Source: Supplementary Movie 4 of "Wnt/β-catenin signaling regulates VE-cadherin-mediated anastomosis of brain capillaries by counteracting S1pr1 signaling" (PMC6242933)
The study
The authors block Wnt signalling at chosen times in living zebrafish embryos and film hindbrain blood vessels, to test what Wnt signalling does in brain vessel growth. The hindbrain capillaries (central arteries, CtAs) arise from the paired primordial hindbrain channels (PHBCs).

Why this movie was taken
It is the treated counterpart of a DMSO control movie. The embryo received IWR-1, a Wnt signalling inhibitor, from 26 hours post fertilization (hpf). Single panel, confocal, lateral view, anterior to the left. The supplement lists one marker, lifeact-GFP (endothelial actin), but the frames show white vessel outlines and red spots. This fits better the related figure panel: ras-mCherry (endothelial membranes, probably white) with nuclear GFP (endothelial nuclei, probably red); this assignment is unsure. No vessel is labelled in the frames. The supplement gives a start around 32 hpf and 15 min intervals, the figure legend around 28 hpf; exact timing is unsure. The printed clock and scale bar label are too small to read reliably.

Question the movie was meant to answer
How do the endothelial cells of the hindbrain vessels behave over time when Wnt signalling is inhibited, and does this differ from control embryos?

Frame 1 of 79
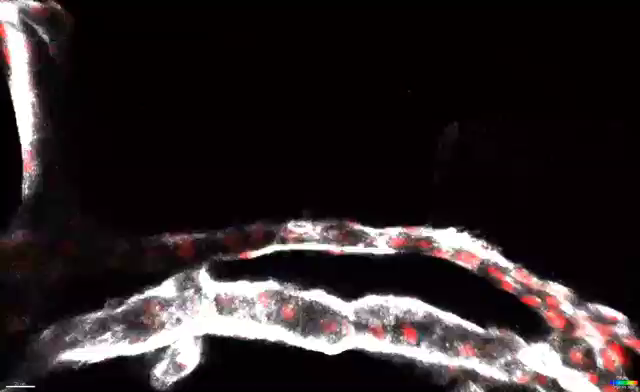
The blood vessels that will supply the hindbrain are still at the parent-vessel stage. The upper longitudinal vessel is probably a PHBC, running beneath the still avascular hindbrain. The wider vessel below may be the lateral dorsal aorta or its carotid continuation, and the anterior vertical vessel is probably the middle cerebral vein; none of these is labelled. Normally, endothelial cells leave the PHBC as tip cells, extend filopodia and invade the hindbrain as CtAs, drawing followers and dividing as they go. In other work, neural Wnt7 acting through endothelial Gpr124 and Reck activates β-catenin and equips tip cells for this entry. IWR-1 stabilises Axin and so promotes β-catenin breakdown; added at 26 hpf, it tests whether cells in an already formed PHBC can still make that step.

At the start, the PHBC cells form a continuous vessel, outlined by what is probably the membrane marker. Their nuclei, if that assignment is right, are packed closely toward the posterior end. The PHBC's dorsal edge is slightly uneven, but no clear sprout enters the hindbrain; one faint, detached signal there has no visible link to it. This cannot yet be called a Wnt effect, because a control embryo might also have few or no CtAs this early.

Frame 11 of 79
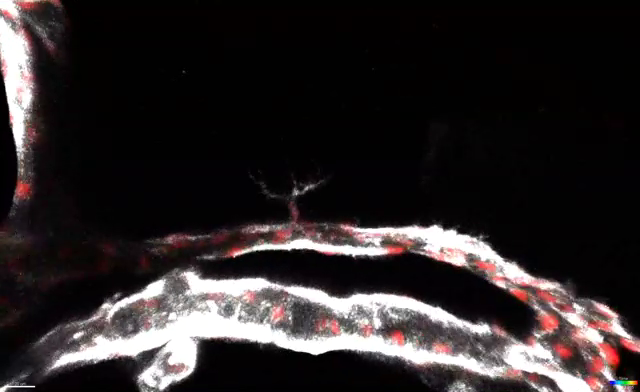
One endothelial cell has left the PHBC and entered the hindbrain despite IWR-1, so the inhibitor has not abolished tip-cell emergence. A faint bump on the PHBC's dorsal wall becomes a thin, forked process by frame 4. Its stalk then lengthens little, while the tip spreads into long, branched, filopodia-like arms, first posteriorly and then anteriorly too. From about frame 8, probable nuclear signal stretches along the stalk, suggesting that the tip cell's nucleus has moved out of the parent vessel and that this is more than a transient protrusion.

VEGF signalling, which drives sprouting in other vessels, probably supports this exploratory, actin-based extension. The cell may have been primed before 26 hpf, or Wnt inhibition may be incomplete. No second sprout is visible along the PHBC, but without the control at this stage that scarcity cannot be assigned to Wnt loss. The next test is whether this cell advances, recruits followers or divides.

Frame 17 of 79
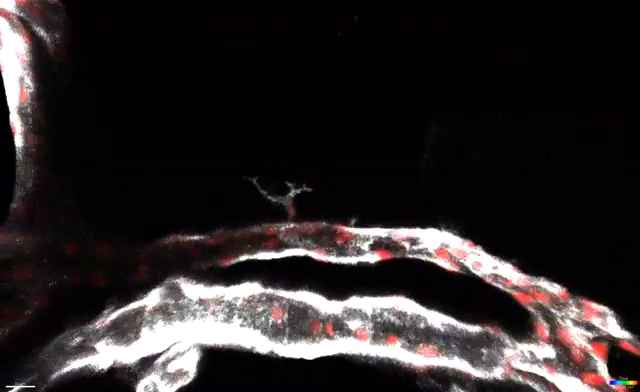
The tip cell pauses near the PHBC and remodels its protrusions over this half hour, rather than advancing. The longer posterior arm shortens, the fine dorsal filaments disappear, and the anterior arm persists with a forked end, so the cell reaches slightly less far dorsally than before. Its actin machinery is evidently active. Probable nuclear signal stays in the short stalk as a single stretch, about 7 µm above the PHBC, with no sign of division or of a follower cell.

The clock runs 5 min per frame, so 30 min without advance is no evidence of a block. In the DMSO control, the first sprout also stands on the PHBC for about 40 min before its nucleus moves out. In other work, Wnt-induced Mmp25 helps tip cells cross the pial basement membrane (PMC11041701), but this pause does not show that step failing. A tiny spur persists on the PHBC's dorsal wall just posterior to this cell without becoming a sprout. The PHBC also looks slightly wider beneath the sprout, possibly through lumen expansion, so the parent vessel is not visibly failing.

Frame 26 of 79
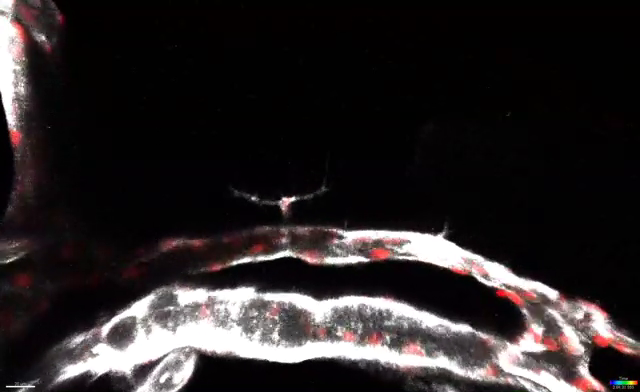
The tip cell takes a clear step into the hindbrain, moving its body out of the stalk under IWR-1. Between frames 17 and 21, about 20 min, the probable nucleus rises from about 7 to 18 µm above the PHBC and rounds up where the arms meet, leaving a very thin stalk. It then settles back to about 14–15 µm, perhaps because that tether is under tension. It remains a single nucleus, with no division or visible follower. In gpr124 mutants, PHBC filopodia form but no cell body emerges (PMC4456509), so this cell has passed the step that fails when the Wnt7 pathway is lost from the start.

A dorsal filament extends around frame 20 but is gone by frame 25, while the posterior arm steadily lengthens and the anterior arm persists. The cell is thus spreading mostly parallel to the PHBC, with only a faint dorsal filament at the posterior arm's end. Such spreading may be search for a path or target, or weak guidance.

Farther posteriorly, another PHBC cell extends a short spur by frame 25. PHBC cells can therefore still initiate protrusions, but whether this one becomes a sprout is open.

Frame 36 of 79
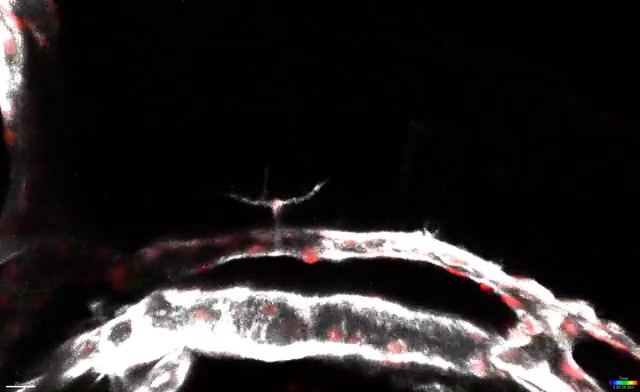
The tip cell keeps rebuilding its protrusions while its body holds position, about 15 µm above the PHBC. Its posterior arm sends out several fine dorsal branches, fullest around frames 31–33, then loses most of them and is left as a firmer, dorsally tilted process. A new thin filament rises near the cell body by frame 36. The probable nucleus stays where the arms meet, on a slender stalk, with no division or visible follower. This is active actin turnover without net advance over 50 min. The DMSO control's first tip cell also holds its nucleus still for a similar time while extending filopodia, and in other work wild-type hindbrain tip cells (at later stages) extend and retract protrusions in many directions before they migrate directly to a target (PMC12702683). Probing in place is therefore not by itself a sign of Wnt loss.

The posterior PHBC spur persists through the interval, its filopodia changing shape, but no cell body emerges, so this second PHBC cell is still probing. The anterior end of the larger ventral vessel meanwhile extends a small branched protrusion, which argues against a general motility block from toxicity.

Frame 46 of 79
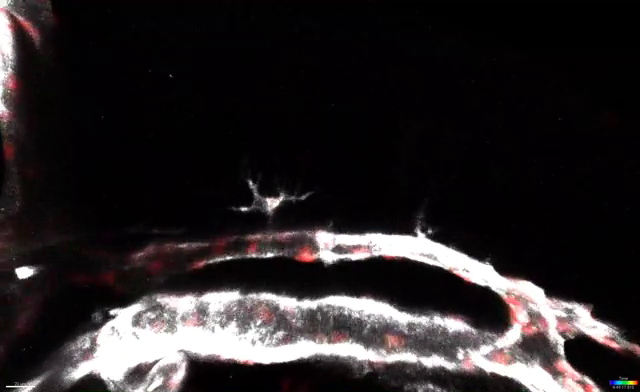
The tip cell now turns its protrusions toward the hindbrain while its body rises only slightly. The fine filament near the cell body at frame 36 thickens into a forked dorsal arm, joined by other dorsal branches around frame 44, while the two arms lying along the PHBC shorten. Dorsal probing is thus available under IWR-1, and the choice among competing arms may depend on a guidance cue such as the chemokine Cxcl12b, which directs brain tip cells in other work (PMC12702683). The cell body broadens into a triangle as its stalk grows fainter, so its link to the PHBC is probably thinning. The nuclear signal is weaker as membrane brightens over the body, so it is probably masked; neither division nor a follower is visible.

The posterior PHBC cell raises a longer dorsal filament by frame 41 and keeps it, shortened, to frame 46, without its body leaving the vessel. Between these two cells, the tiny spur first seen in the early frames is again clear from about frame 41. Three PHBC sites thus carry protrusions. The DMSO control at a comparable stage also has one emerged cell with others still probing beside it.

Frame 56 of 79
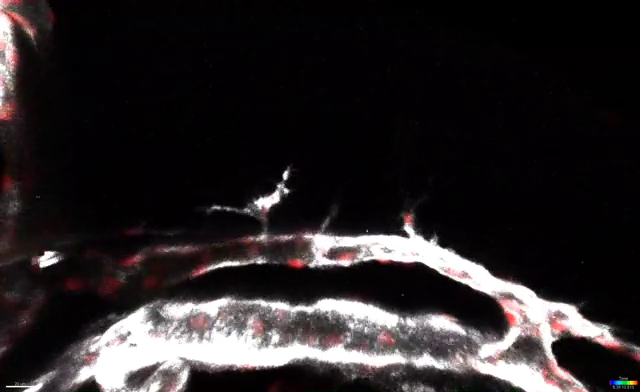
A second endothelial cell now leaves the PHBC, so its long probing ended in exit. Its spur carries a faint dorsal process by frame 54, and between frames 55 and 56, within 5 min, probable nuclear signal appears at the spur's outer end, about 10 µm above the parent vessel, although a single frame cannot exclude a brief excursion. The exit comes about 4.6 h into the movie and some 2.5 h after the spur became clear, so the slow step lies before nuclear exit. The small spur between the two cells also lengthens by about frame 51 and remains a thin process without visible nuclear signal.

The first tip cell becomes polarised: its posterior-dorsal arm branches and extends, its other dorsal arm is lost, and by frame 56 membrane gathers into a shorter, thicker process. Probable nuclear signal reappears where the body meets the stalk, so the nucleus may be lagging; a follower's nucleus is also possible. The stalk is clearer again, so it has not broken. PHBC cells in the DMSO control also exit one after another, with a lag of about 1.5 h after the first, so staggered exit alone does not show that IWR-1 slows invasion. A longer lag here would need age-matched embryos to interpret.

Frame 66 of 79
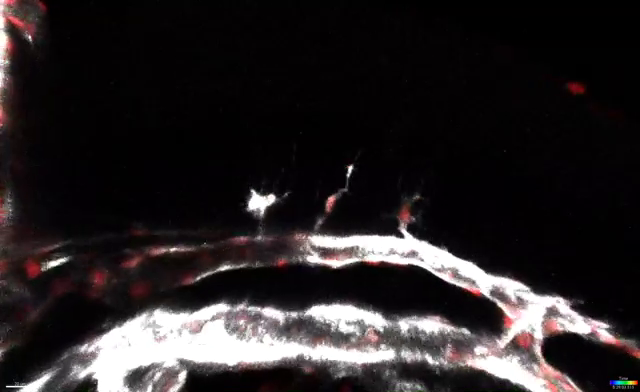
A third endothelial cell now leaves the PHBC and advances quickly: the thin process between the other two had no visible nucleus at frame 56, but probable nuclear signal sits at its base by frame 58 and about 19 µm above the vessel by frame 61, 15 min later. This is fast, directed movement of a cell body into the hindbrain under IWR-1. The cell then holds its body nearly still while its leading process extends dorsally to about frame 64, becoming kinked with a small bright tip by frame 66. The posterior cell's nuclear signal stays outside the PHBC, so its exit was not a brief excursion.

The first tip cell loses its polarity. It withdraws its anterior and posterior arms, briefly raises a new dorsal one, then contracts into a compact, spiky body on a thin stalk. This may be failed adhesion, stress or rounding before division; no division is visible.

Each sprout still appears to hold a single cell, as do the young sprouts of the DMSO control. Early sprouts thus look alike in the two conditions, either because Wnt signalling is not needed for this step at this stage or because inhibition is incomplete.

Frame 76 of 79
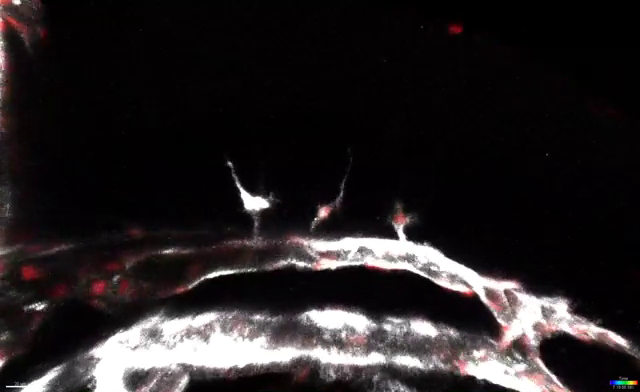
The three sprouting cells go on extending and retracting protrusions without net advance over this 50 min. The first tip cell spreads again from its compact state without visibly dividing, which makes rounding for mitosis unlikely. It raises two opposing dorsal arms by frame 71, then loses the posterior one and strengthens the anterior one, so it regains polarity in a new direction while its body stays about 21 µm above the PHBC.

The middle cell withdraws its leading process almost completely by frame 71, then sends out a long, thin one by frame 76. Its probable nucleus slips back several micrometres meanwhile, as if the process had been bearing load. The posterior cell stays compact on its stalk, with only short filopodia.

The cells can thus rebuild actin-based processes within a few frames, which argues against simple exhaustion or death. The processes probably lack lasting adhesion or a directing cue at this point. The same probing with a nearly stationary nucleus occurs in the DMSO control, so it probably belongs to an early, exploratory phase of tip-cell behaviour rather than to Wnt loss. The PHBC remains continuous, and no follower visibly enters any sprout.

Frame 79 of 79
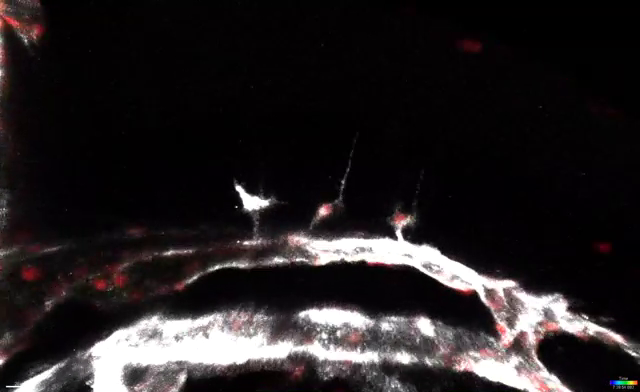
The three cells end the movie still rebuilding protrusions while their bodies hold position. The first tip cell's anterior dorsal arm shortens at every frame and becomes blunt, with a swollen tip at frame 78, as if membrane were drawn back into a process that lost its hold. The middle cell's thin process meanwhile lengthens dorsally, and the posterior cell, until now limited to short filopodia, sends up a long, fine filament by frames 78–79. Neither of their probable nuclei follows within these 15 min.

Neighbouring cells retract and extend at the same time, so each probably cycles independently rather than responding to one change in the tissue. By the end, about 6.5 h in, no sprout has visibly divided, recruited a follower or joined another vessel. That does not mark a defect: the DMSO control ends with four similarly short, apparently single-celled, unconnected sprouts whose probable nuclei stand about 5–19 µm above the PHBC, against about 11–21 µm here. Exit from the PHBC and early entry into the hindbrain therefore look largely normal under IWR-1. A later effect, on directed growth or on joining other vessels, remains possible because the movie stops before that stage.

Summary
The PHBC is the parent vessel from which hindbrain arteries grow. Its endothelial cells become tip cells, leave, invade and draw followers. In other work, neural Wnt7 signalling to β-catenin enables this entry. Here IWR-1 was present from 26 hpf.

The printed clock advances 5 min per frame, not the stated 15, so the movie spans about 6.5 h. The PHBC starts without a clear sprout. One cell sends out a process by frame 4 (15 min), and probable nuclear signal enters its stalk from about frame 8 (35 min). Between frames 17 and 21 its nucleus rises from about 7 to 18 µm above the PHBC. It then extends, branches and withdraws protrusions while its body stays about 15–22 µm out. A posterior cell, probing by frame 25 (2 h), moves its probable nucleus out by frame 56 (4.6 h). A middle cell follows at frames 58–61 (about 5 h), reaching 19 µm in 15 min. At frame 79 all three remain short and seemingly single-celled, with no visible division, follower or connection. The PHBC stays continuous.

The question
Under IWR-1, PHBC endothelial cells still sprout and move their bodies into the hindbrain, much as in the DMSO control. The control (about 3.7 h, 3 min per frame) also begins without sprouts, sends out a first cell and then others hours later, and ends with four short, apparently single-celled, unconnected sprouts. Their probable nuclei stand about 5–19 µm from the PHBC, against about 11–21 µm here (frame 79). Its tip cells also probe with nearly stationary nuclei. The movie therefore gives no clear sign of impaired sprouting or early invasion, matching the authors' description of it. The later exits come later here (4.6–5 h against 2.4–3.3 h), but starting ages may differ and there is one embryo each, so a delay is possible but not shown. In gpr124 mutants no cell body leaves the PHBC (PMC4456509), so treatment at 26 hpf may come after the critical step or inhibit incompletely. Joining of vessels is not reached here; in the authors' dorsal movies, treated sprouts advance well into the hindbrain, while several control sprouts join and lumenise. An effect of Wnt loss on that later step must be judged there.

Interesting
First, the three cells exit at different times, two of them close together after a long delay (frames 56–61). The control is staggered too, so slow competition between neighbours could explain this without Wnt; waning inhibition is another possibility. The timing is fairly sure, the cause unknown. A Wnt reporter imaged during IWR-1 treatment, and separate Notch perturbation, would test these.

Second, the first tip cell shows little nuclear signal at frames 46, 66 and 79, while its membrane signal is strong and its neighbours keep theirs. The control's first tip cell also loses nuclear signal as its body brightens, so masking by bright membrane is the likeliest cause, and no IWR-1 effect or stress is needed. Separate channels and z-sections would settle it.

Third, tip-cell bodies move in short bursts: the first and third cells each advance over 10 µm in 15–20 min, then hold or slip back while protrusions keep cycling. Wild-type brain tip cells studied at later stages pass from non-directional probing to directed migration under Cxcl12b–Cxcr4a (PMC12702683). These cells may not yet have made that switch. I am sure of the bursts and moderately sure of the comparison. Following treated and control embryos of matched age for longer, with Cxcr4a activity perturbed, would test whether Wnt loss delays the switch.

